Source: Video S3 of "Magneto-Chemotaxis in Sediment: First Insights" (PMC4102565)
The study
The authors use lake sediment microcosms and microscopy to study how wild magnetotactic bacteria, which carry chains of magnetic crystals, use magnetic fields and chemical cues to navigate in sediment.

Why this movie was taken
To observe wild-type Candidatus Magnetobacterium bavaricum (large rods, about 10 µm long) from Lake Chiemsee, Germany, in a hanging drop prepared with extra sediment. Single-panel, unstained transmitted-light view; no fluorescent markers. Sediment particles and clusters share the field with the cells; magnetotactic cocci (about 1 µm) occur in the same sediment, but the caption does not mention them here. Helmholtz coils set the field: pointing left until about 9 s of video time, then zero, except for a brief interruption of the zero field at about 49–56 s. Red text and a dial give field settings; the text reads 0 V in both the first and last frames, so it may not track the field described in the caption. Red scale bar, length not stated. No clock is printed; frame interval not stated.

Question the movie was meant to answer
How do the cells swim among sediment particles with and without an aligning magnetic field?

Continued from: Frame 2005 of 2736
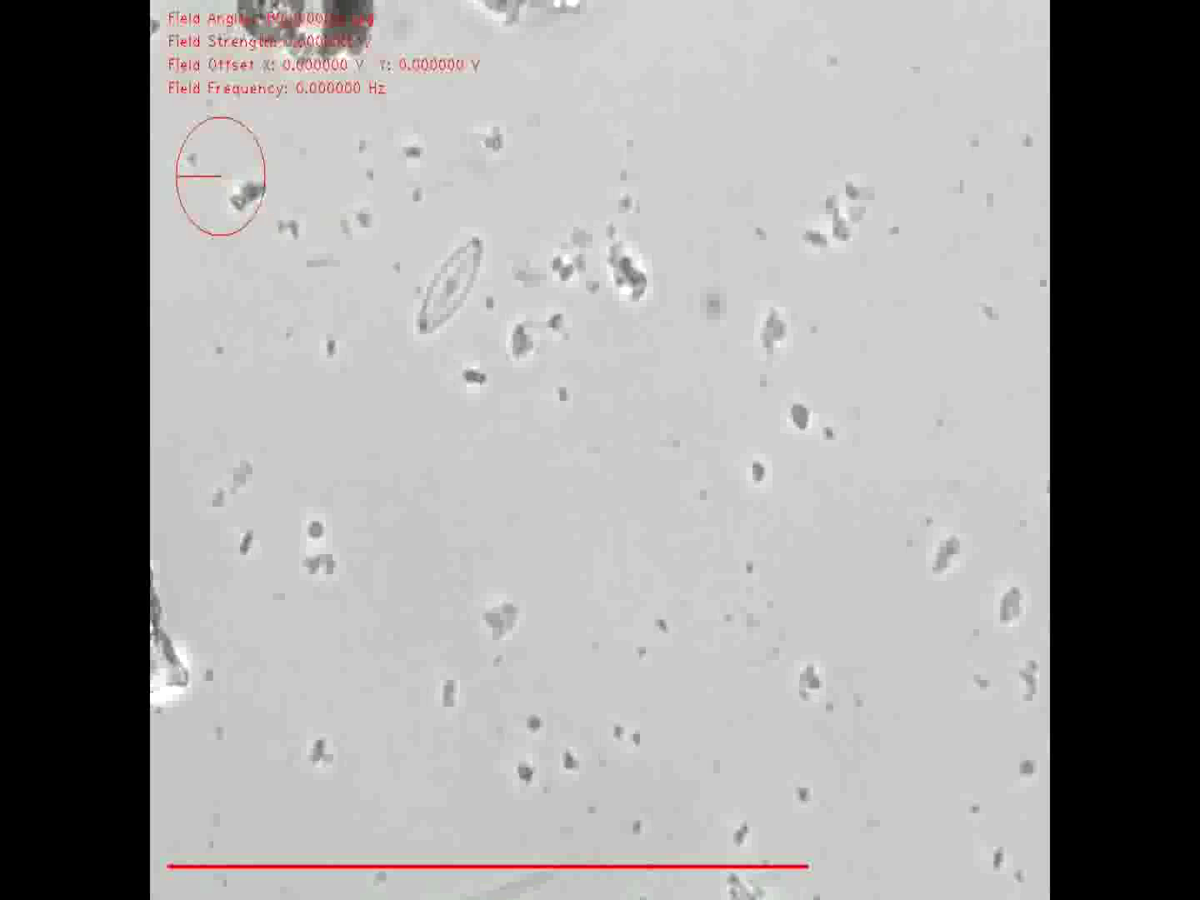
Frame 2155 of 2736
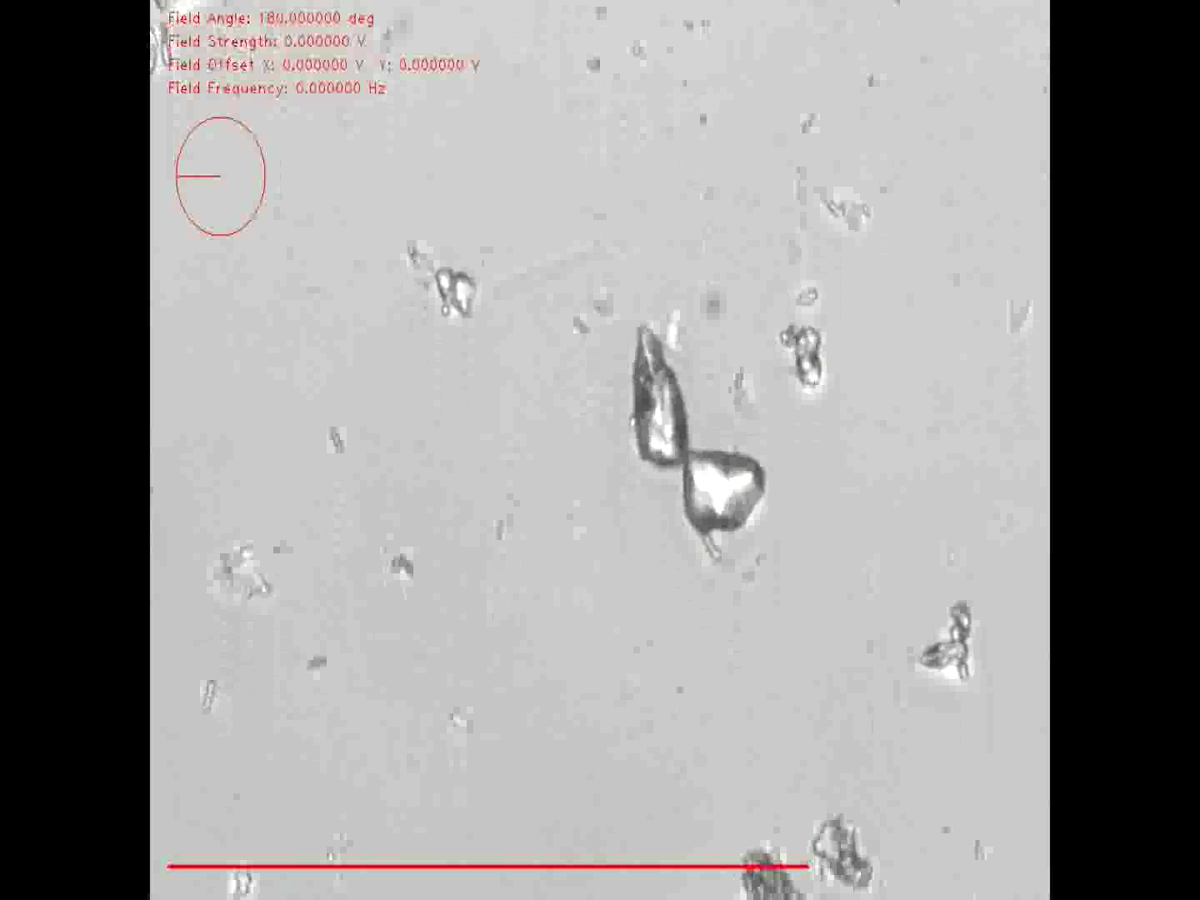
The slowing rod was starting a turn, the last of the options left open before. Next to the same grain, its body swings from nearly parallel to steep within about one second, with hardly any travel. It then leaves across the former field axis in one continuous run of about fifteen body lengths, its body along its path, growing pale as it leaves the focal plane and darkening again as it returns. Neighbouring sediment keeps its spacing, so drift cannot explain this run. A flagellar pause or reversal while pivoting, then renewed thrust, would explain the slow turn and fast departure. Without magnetic torque, nothing returns the body to its old axis. A smaller body nearby swims more slowly along a gentle curve on a different heading.

The stage then returns to the two large bright grains seen during the field return. The dark rod-like body that held its place then is still in the same spot about half a minute later, at an assumed 25 frames per second, so it is debris or firmly attached. Around it, rods in open water now lie obliquely or steeply, where during the field return most lay parallel: the same place without the order.

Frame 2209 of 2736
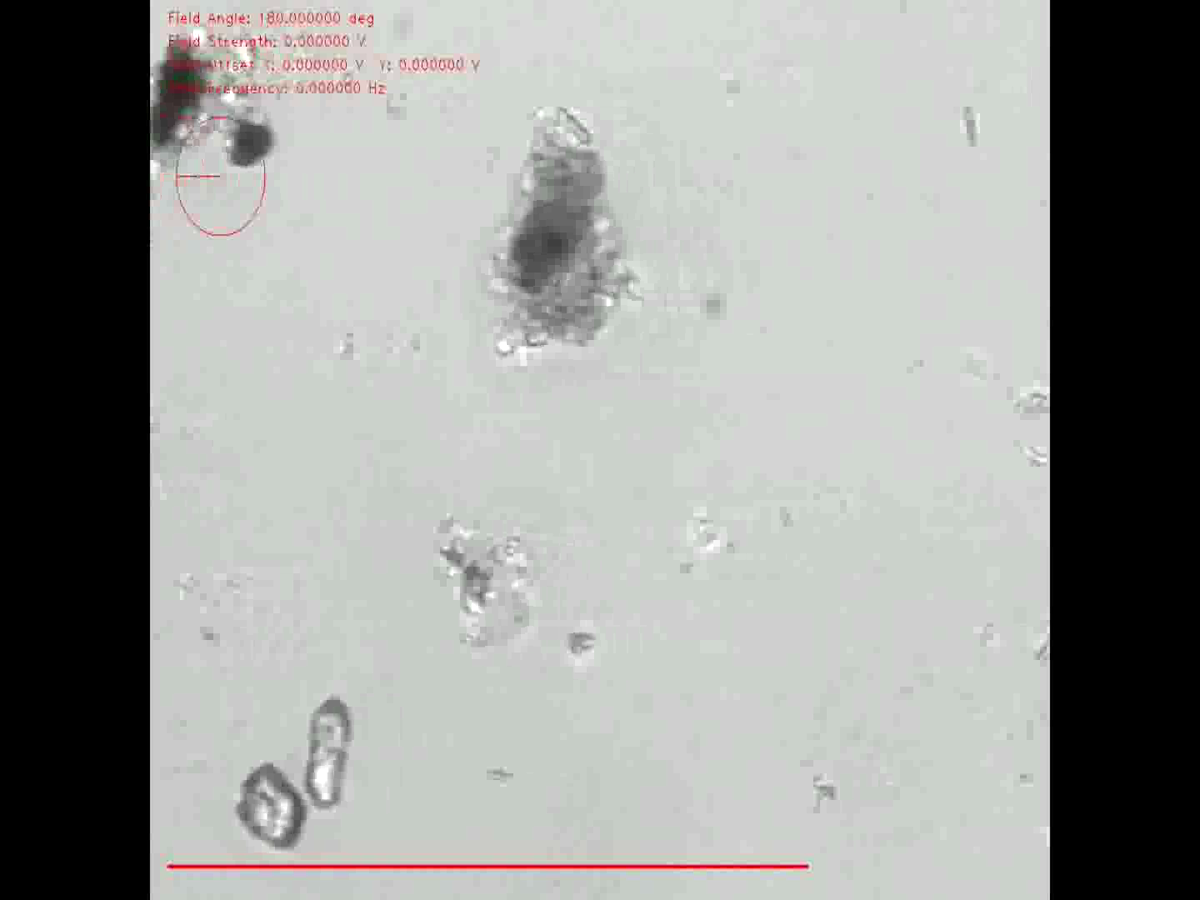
No rod can be shown swimming in this interval, so it adds little about unguided motility. The stage leaves the two bright grains, taking the rods there out of view, then sweeps across new sediment. During a brief stop among mineral grains and organic aggregates, small rod-like bodies keep both place and angle. They could be idle, stuck or debris, but the two views are so alike that repeated image content may explain the stillness.

In the last area, a small body lies nearly parallel to the old field axis yet keeps its distance from the paired elongate grains, so it is not travelling, and its angle is no evidence of magnetic guidance. A steep rod in open water has only just come into view, and its motion is unknown.

The aggregates could shelter cells inside or behind them, as earlier disappearances at their edges suggested, so few visible swimmers need not mean few live cells.

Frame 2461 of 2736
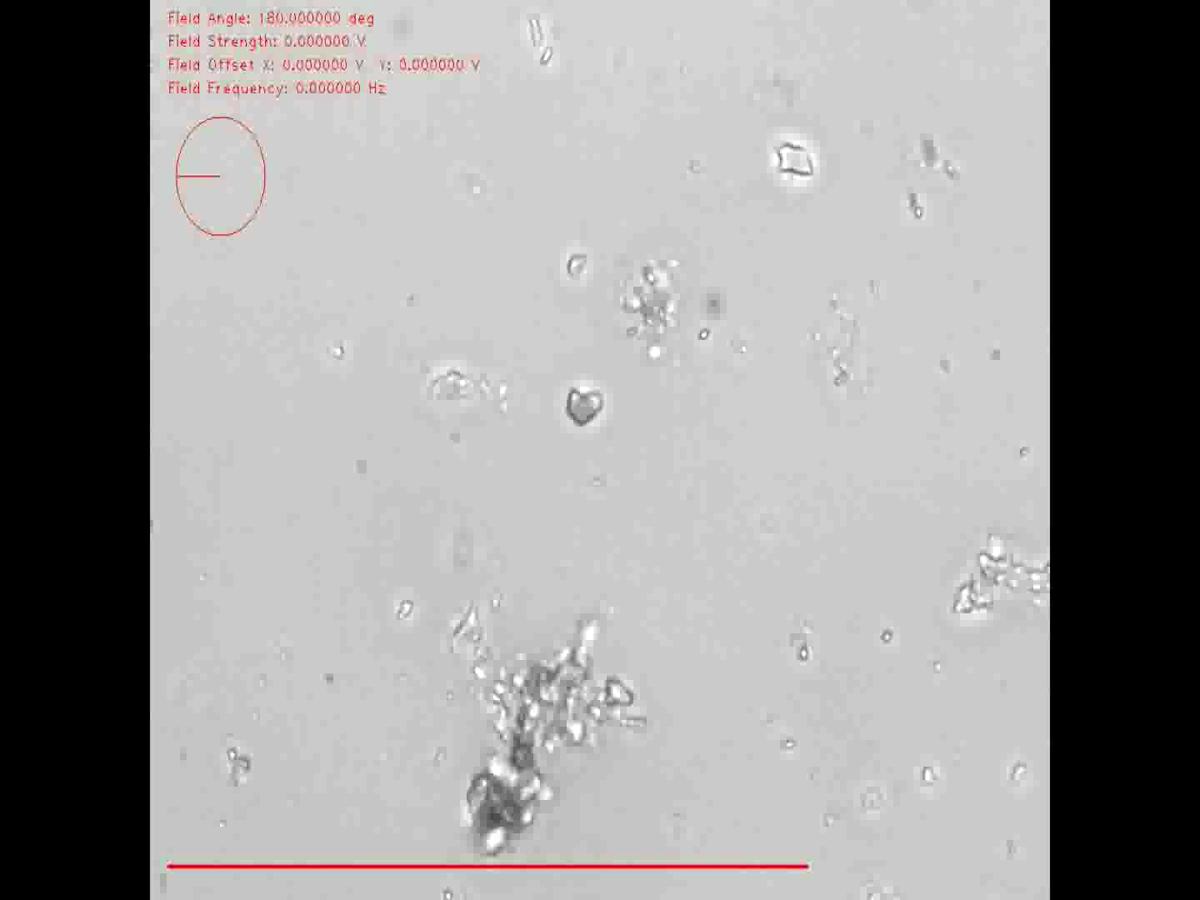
Swimming at zero field is vigorous here: once the stage settles on sparser sediment, rods and smaller bodies cross it on curved paths at many angles while the grains keep their places. One long rod runs steeply across the former field axis for well over ten body lengths, passes a small grain without pausing and leaves view. Another crosses about as far, at first close to the old field direction, touching small grains on its way. It then turns steep, slows above the branching aggregate and fades out of focus. Without torque, even a rod that happens to follow the old axis soon leaves it.

A shorter body works along a loose particle cluster, lingers there for about half a second, moves on to the same small grain and touches it, ending beside it. Small cells thus meet and leave sediment repeatedly.

A pale, double-outlined body runs steeply, stops, turns, moves aside, then advances and backs along a new line. It is probably a *M. bavaricum* rod above or below the focal plane, because rods followed elsewhere take on the same double outline as they leave focus. Its run, pivot and reversal fit flagellar swimming, and nearby fixed particles argue against bulk flow.

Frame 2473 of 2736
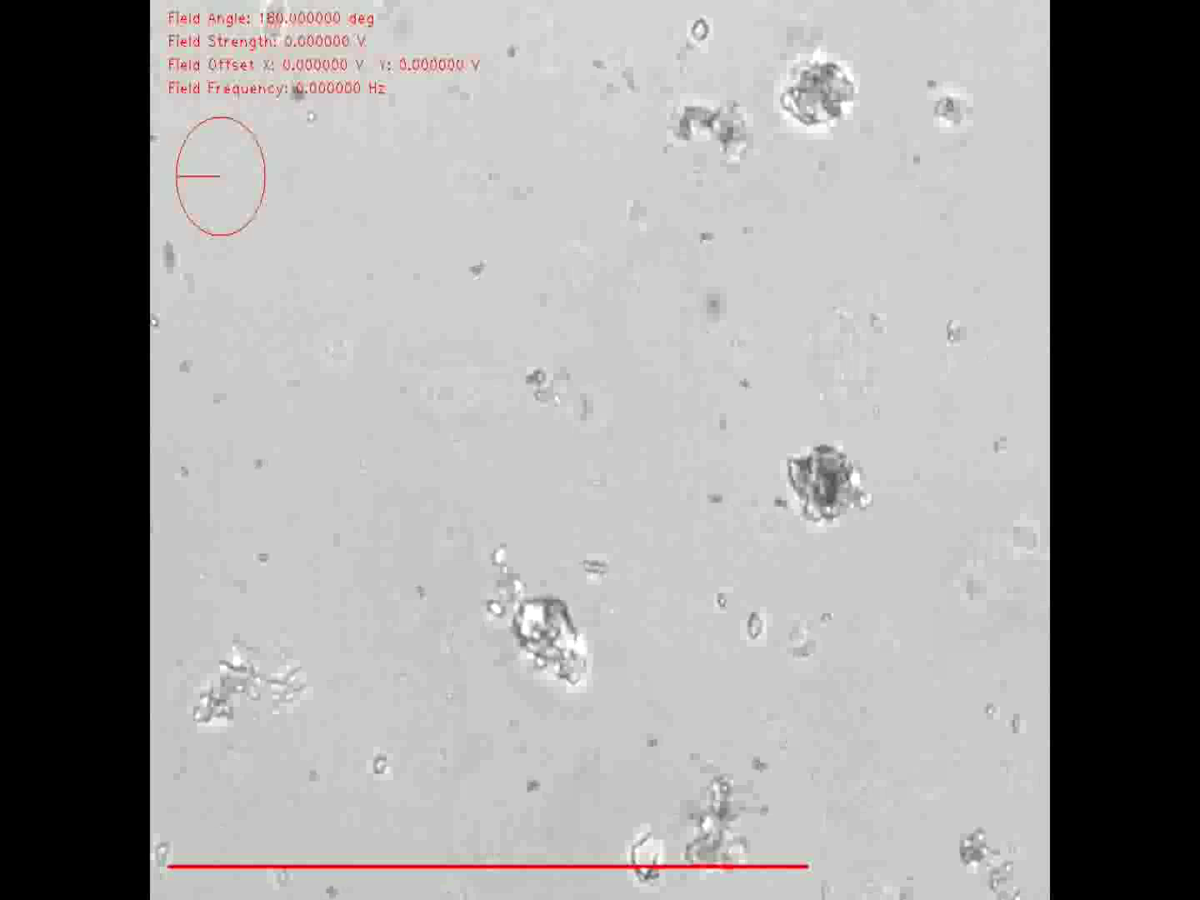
The short cell that had been touching the small grain moves on rather than staying attached. It reached the grain from one side and is next seen leaving on the other, about one of its own lengths clear, still steep to the old field axis and heading toward a neighbouring dark body. It has therefore slipped past the grain rather than reversed away from it. Surrounding grains stay in place, so flagellar thrust explains this better than bulk flow. Contact held it for less than a second at an assumed 25 frames per second.

A smaller dark body also shifts by about its own length, mostly along the former field direction, while its nearest neighbour stays put. It may be a coccus or a tilted rod, and one step cannot show magnetic guidance.

The stage then moves, ending both tracks. In the new sediment, many small bodies and a few rods lie among the aggregates, but the views are too close in time to show which of them swim.

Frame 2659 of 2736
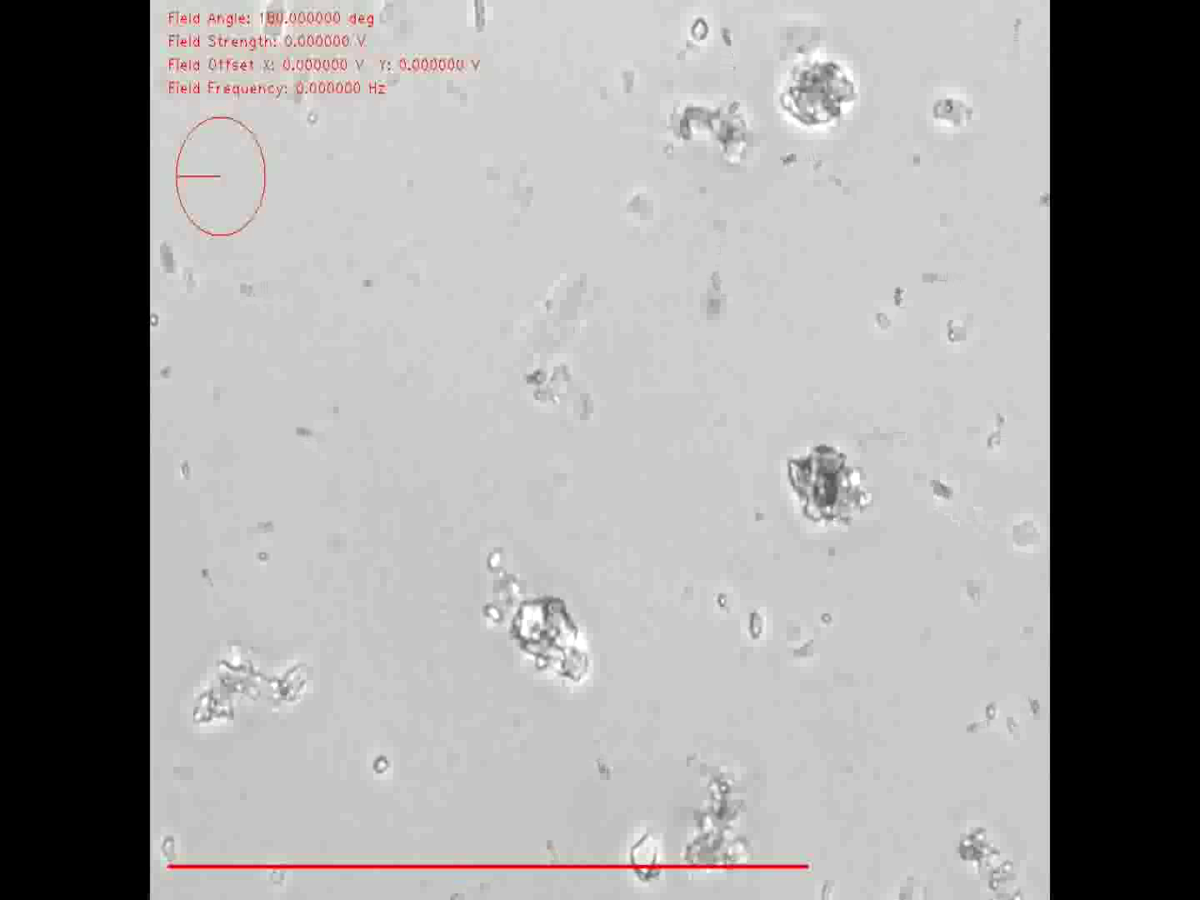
The cells in this field are magnetically aligned again, although the caption lists no field at this point. For about the first four seconds, at an assumed 25 frames per second, most of the swimmers, largely bodies about half a rod's length, travel in the old field direction, nearly parallel to its axis: about two-thirds of the tracks that can be followed. A few go the opposite way along it. A pale, double-outlined rod shuttles back and forth along the same axis beside the tip of an aggregate. Grains stay fixed and speeds differ, so flow does not explain this. The field was probably on, unrecorded by the caption and the readout.

Near frame 2590 the order fails across the whole field within about a second. Tracks curve away, and soon only about a quarter still follow the old direction. A shared drift or a chemical gradient would not be expected to vanish so abruptly; loss of magnetic torque would. The shuttling rod turns steep, darkens as it passes through focus, and swims off, confirming that the double outline is defocus.

One small cell passes the edge of a branching aggregate along the axis, slows obliquely toward a larger aggregate and retreats steeply from within about a body length of it. Touch, a chemical cue or a spontaneous flagellar reversal could do this.

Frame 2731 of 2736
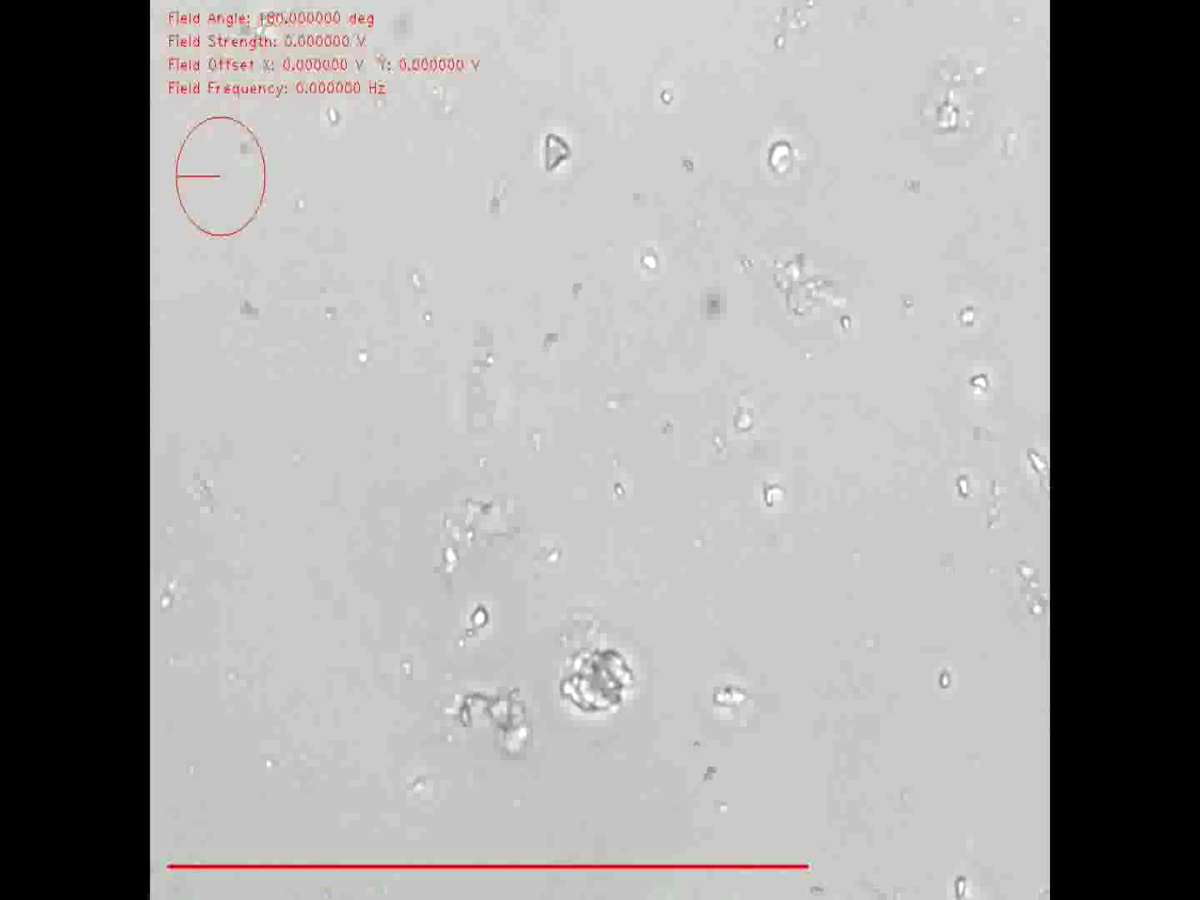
The cells keep swimming on mixed headings, so the alignment seen a few seconds earlier has not returned. Measured against the round aggregate, which discounts the stage move, one long rod runs steeply past the arched aggregate, covering about five to seven body lengths in a second at an assumed 25 frames per second. Another crosses it obliquely, partly along the old field direction, and fades from focus. A shorter rod swims a slow curve, first almost perpendicular to the old field axis and then bending partly against the old field direction, while a grain just below it stays put. Flagellar thrust explains these divergent paths better than flow. A north-seeking cell held by the field should not take the last heading.

Several rods here carry a pale double outline, at least two at once, and they move and turn as the in-focus rods do. They are probably the same kind of cell above or below the focal plane, so swimming fills the depth of the drop as well as this plane.

Near the movie's end, many small bodies stay fixed; the focus change makes cells and grains hard to separate.

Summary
*Candidatus* M. bavaricum separates steering from propulsion: from other work, magnetite chains act as a compass needle while flagella supply thrust. Times assume 25 frames per second, since the movie has no clock; loss of alignment near 9 s and 56 s agrees with the caption at that rate.

With the field on (to about 9 s), rods swam along its axis past sediment, and some backed away from grains and returned along the same line (frames 1–230). Within about a second of the switch, rods turned off the axis, but swimming continued. At zero field, rods ran straight or curved, circled, slid past grains, and reversed or pivoted beside them before leaving on new headings (frames 231–1220, about 9–49 s).

During the brief field return (stated 49–56 s), nearly all followed cells travelled the same way along the axis, then turned off it by about 58 s (frames 1281–1471). Mixed headings followed. A third aligned episode, absent from the caption, appeared near 99–103 s (frames 2481–2590) and ended abruptly; headings then stayed mixed. Flagellar thrust drove the tracks, because neighbouring grains kept their places. Many rod-like bodies never moved and may be idle cells, stuck cells or debris. The field readout registered none of these changes.

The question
The movie answers this largely. With an aligning field, cells swim nearly parallel to it, pass grains, probably over or under them, or back off along the same axis and try again (frames 1–230, 1281–1400, probably 2481–2590). Without it, they still swim, but along mixed, often curved paths, and a retreat from a grain commonly ends in a new heading (frames 231–1220, 1484–2466, 2600–2731). The field thus appears to set the axis rather than enable movement; reversals set the direction along it. The repeated return and loss of alignment is the strongest evidence.

Stage moves, defocus and the unconfirmed clock limit the answer. There is no field-reversal test, and sediment this loose cannot show navigation through natural pore spaces.

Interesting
1. Cells back off from grains with the field on (frames 71–226) and off (671–806, 1856–1931, 2006–2096), but only aligned cells retrace the same line. The field may turn a touch response into repeated probing along one axis. Other work also reads backward runs as touch responses (PMC8870540). Confidence: high for the reversals, moderate for touch as the cause, since one rod also turns repeatedly with no obstacle in focus (1071–1156). Test: high-speed tracking with labelled flagella around inert beads and oxygen-consuming aggregates, with the field on and off.

2. Many cells align again near the end with no field listed (frames 2481–2590). Confidence: high for the shared axis and its sudden loss, moderate that the coils were on. Test: the coil log for this recording, or a repeat with the field switched at recorded times.

3. Two rods curve in opposite senses near grains, one far more slowly than the straight runners (frames 668–979). Different surfaces, opposite flagellar rotation or grain contact could explain this. Confidence: moderate for the curves, low for the mechanism. Test: three-dimensional tracking near and far from glass, at zero field, to compare turning sense with surface position.

